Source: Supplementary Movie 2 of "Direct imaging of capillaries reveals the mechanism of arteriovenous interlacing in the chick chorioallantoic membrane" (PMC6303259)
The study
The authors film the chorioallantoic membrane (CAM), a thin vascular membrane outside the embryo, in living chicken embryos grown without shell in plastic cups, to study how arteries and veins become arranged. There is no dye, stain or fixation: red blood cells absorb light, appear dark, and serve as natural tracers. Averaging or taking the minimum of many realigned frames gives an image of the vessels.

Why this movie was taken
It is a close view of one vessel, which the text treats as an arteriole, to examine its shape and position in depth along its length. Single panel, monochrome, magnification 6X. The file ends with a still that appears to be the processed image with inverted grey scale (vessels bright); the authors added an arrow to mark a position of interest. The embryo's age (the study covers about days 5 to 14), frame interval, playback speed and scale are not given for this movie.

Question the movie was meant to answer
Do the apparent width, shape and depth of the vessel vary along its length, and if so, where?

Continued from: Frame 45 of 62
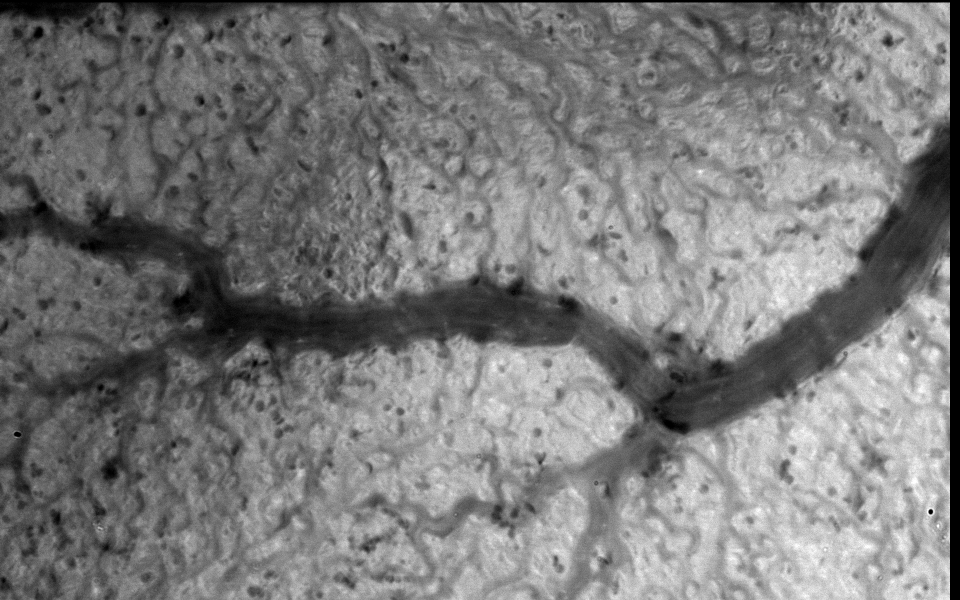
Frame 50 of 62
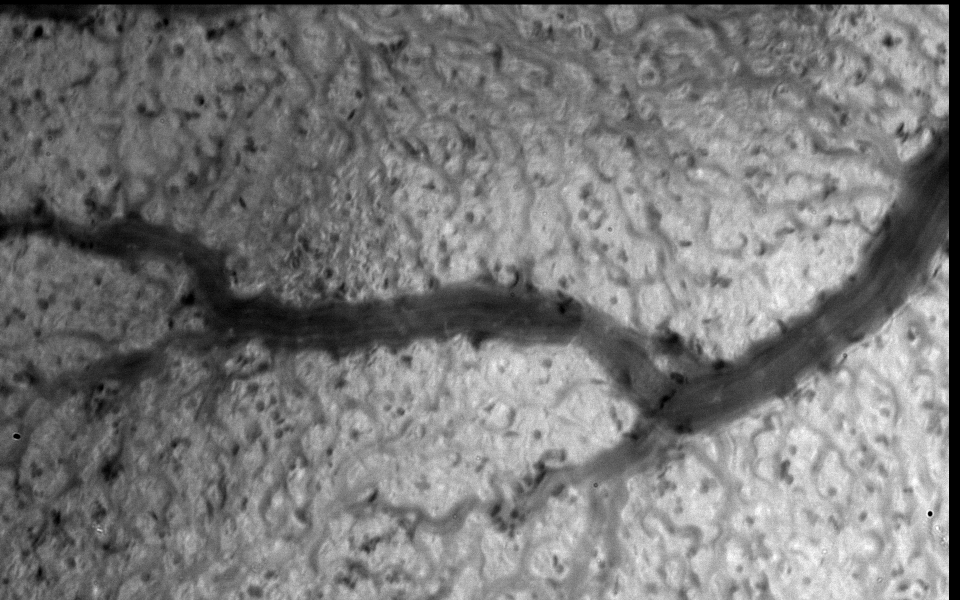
The lower branch regains red cells and, in the third frame, briefly carries more than at any other time in the movie, while the twig descending from it pales. By the end it is a broad column only slightly richer than usual, again without clear calibre change. Uneven splitting of cells between two open paths remains a likely cause, although a dense bolus of cells entering the branch would look the same, and a regular see-saw is not established.

The elongated body at the branch mouth becomes a curved dark line, then breaks up, and the clump just below the bend disperses. Slow or overlying cells therefore supplied part of that edge's darkness, but the edge itself remains after they leave, as expected of a fixed turn or overlap.

At the inner corner of the bend, cells again pass around a small pale tissue island. This looks like a capillary channel bridging the corner beside or over the trunk, though a connection is unproven.

The mid-vessel step persists with a softer rim, as does the pale band. The lobed cluster below the bend has not moved, which fits fixed tissue cells.

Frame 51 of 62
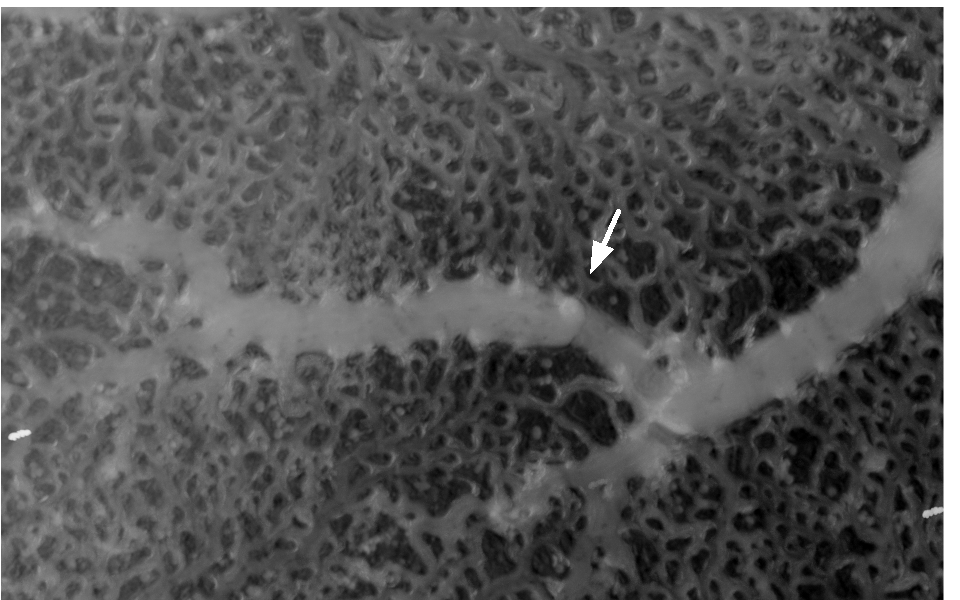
No new event in the tissue is shown here: the authors' processed still pools blood passage over many frames, with absorption now inverted, so it maps perfused paths. Capillaries that looked sparsely filled form an almost continuous mesh around small tissue islands. A few much larger islands border the trunk near the bend, so fewer capillaries seem to serve the tissue beside it there.

The arrow points at the mid-vessel step, which the authors' legend gives as the exact site where the vessel delaminates, that is, separates from the upper layer: a flat, wider part lies on top and continues into a narrower, cylindrical part beneath. The still agrees with this, as the wide mid-portion ends in a rounded contour and the stretch beyond is narrower and absorbs less. The image itself shows width and absorption rather than depth; overlying tissue washing out the deeper part would explain its paleness. The oblique edge at the branch mouth also persists and may be a second change of level, which the authors do not mark.

The small island at the bend's inner corner remains ringed by perfused channels, supporting a capillary bridge. Some rounded bodies, including the lobed cluster, lie within or against islands, as expected of fixed tissue cells.

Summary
The chorioallantoic membrane takes up oxygen by spreading blood from larger vessels through a dense capillary sheet. Here the presumed arteriole stays perfused throughout frames 1–50: its lengthwise streaks of red cells keep re-forming while its course holds and its width varies by only a few per cent. Flow direction was never resolved.

Supply to the finer vessels flickers from frame to frame, with little memory and no clear rhythm. The lower branch at the bend and its twig both pale at frames 18 and 38; the branch is thin at 25, rich at 26–27, poorer by 28, and richest at 48. Uneven delivery of red cells at branch points is the likeliest cause, with pulsatile flow possible. Capillary cells come and go, but many rounded dots never move and are probably fixed cells in the tissue.

The abrupt mid-vessel step outlasts all this exchange. The processed still at frame 51 pools many moments of passage, showing the same step and a nearly continuous capillary mesh.

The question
Width and shape clearly vary. The broad, dark mid-portion ends in a rounded contour, and the stretch leading to the bend is about a fifth narrower and absorbs roughly a third less light across its width, before the trunk becomes broad and dark again beyond the bend. The step is present in every frame from 1 to 50 at the same place, while the blood is replaced.

The authors' arrow at frame 51 marks this step as the exact point of delamination: a flat, wider part on top becomes a narrower, cylindrical part underneath. The movie shows the narrowing directly; depth is not measured and rests on the authors' reading. A second edge, at the lower branch's mouth, also persists through frames 1–50 and in the still, so it may be another change of level, although slow or overlying cells add to its contrast.

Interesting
First, the supposedly rounder stretch is paler than the flat one, although flattening alone should make the flat part the thinner path for light. Scattering by tissue over a deeper vessel, or a truly smaller lumen, could explain this. I am confident of the paleness, not of its cause. Optical sectioning with labelled plasma would give depth and cross-section on both sides of the step.

Second, a few large tissue islands lie beside the trunk near the bend (frame 51). In other chorioallantoic membranes, islands enlarge beside an established vessel, which sinks slightly while a capillary mesh partly re-forms above it (PMC8669669). The same sequence may have happened here, but this was not filmed. Mapping islands and vessel depth over days would test it.

Third, dark spots recur at fixed points on the trunk's margin and at the step's upper corner. They may be side channels seen end-on, like the vertical chimneys the authors describe in other movies, or capillaries that merely cross the trunk; I am unsure which. Three-dimensional imaging with labelled endothelium would show whether the lumens connect.

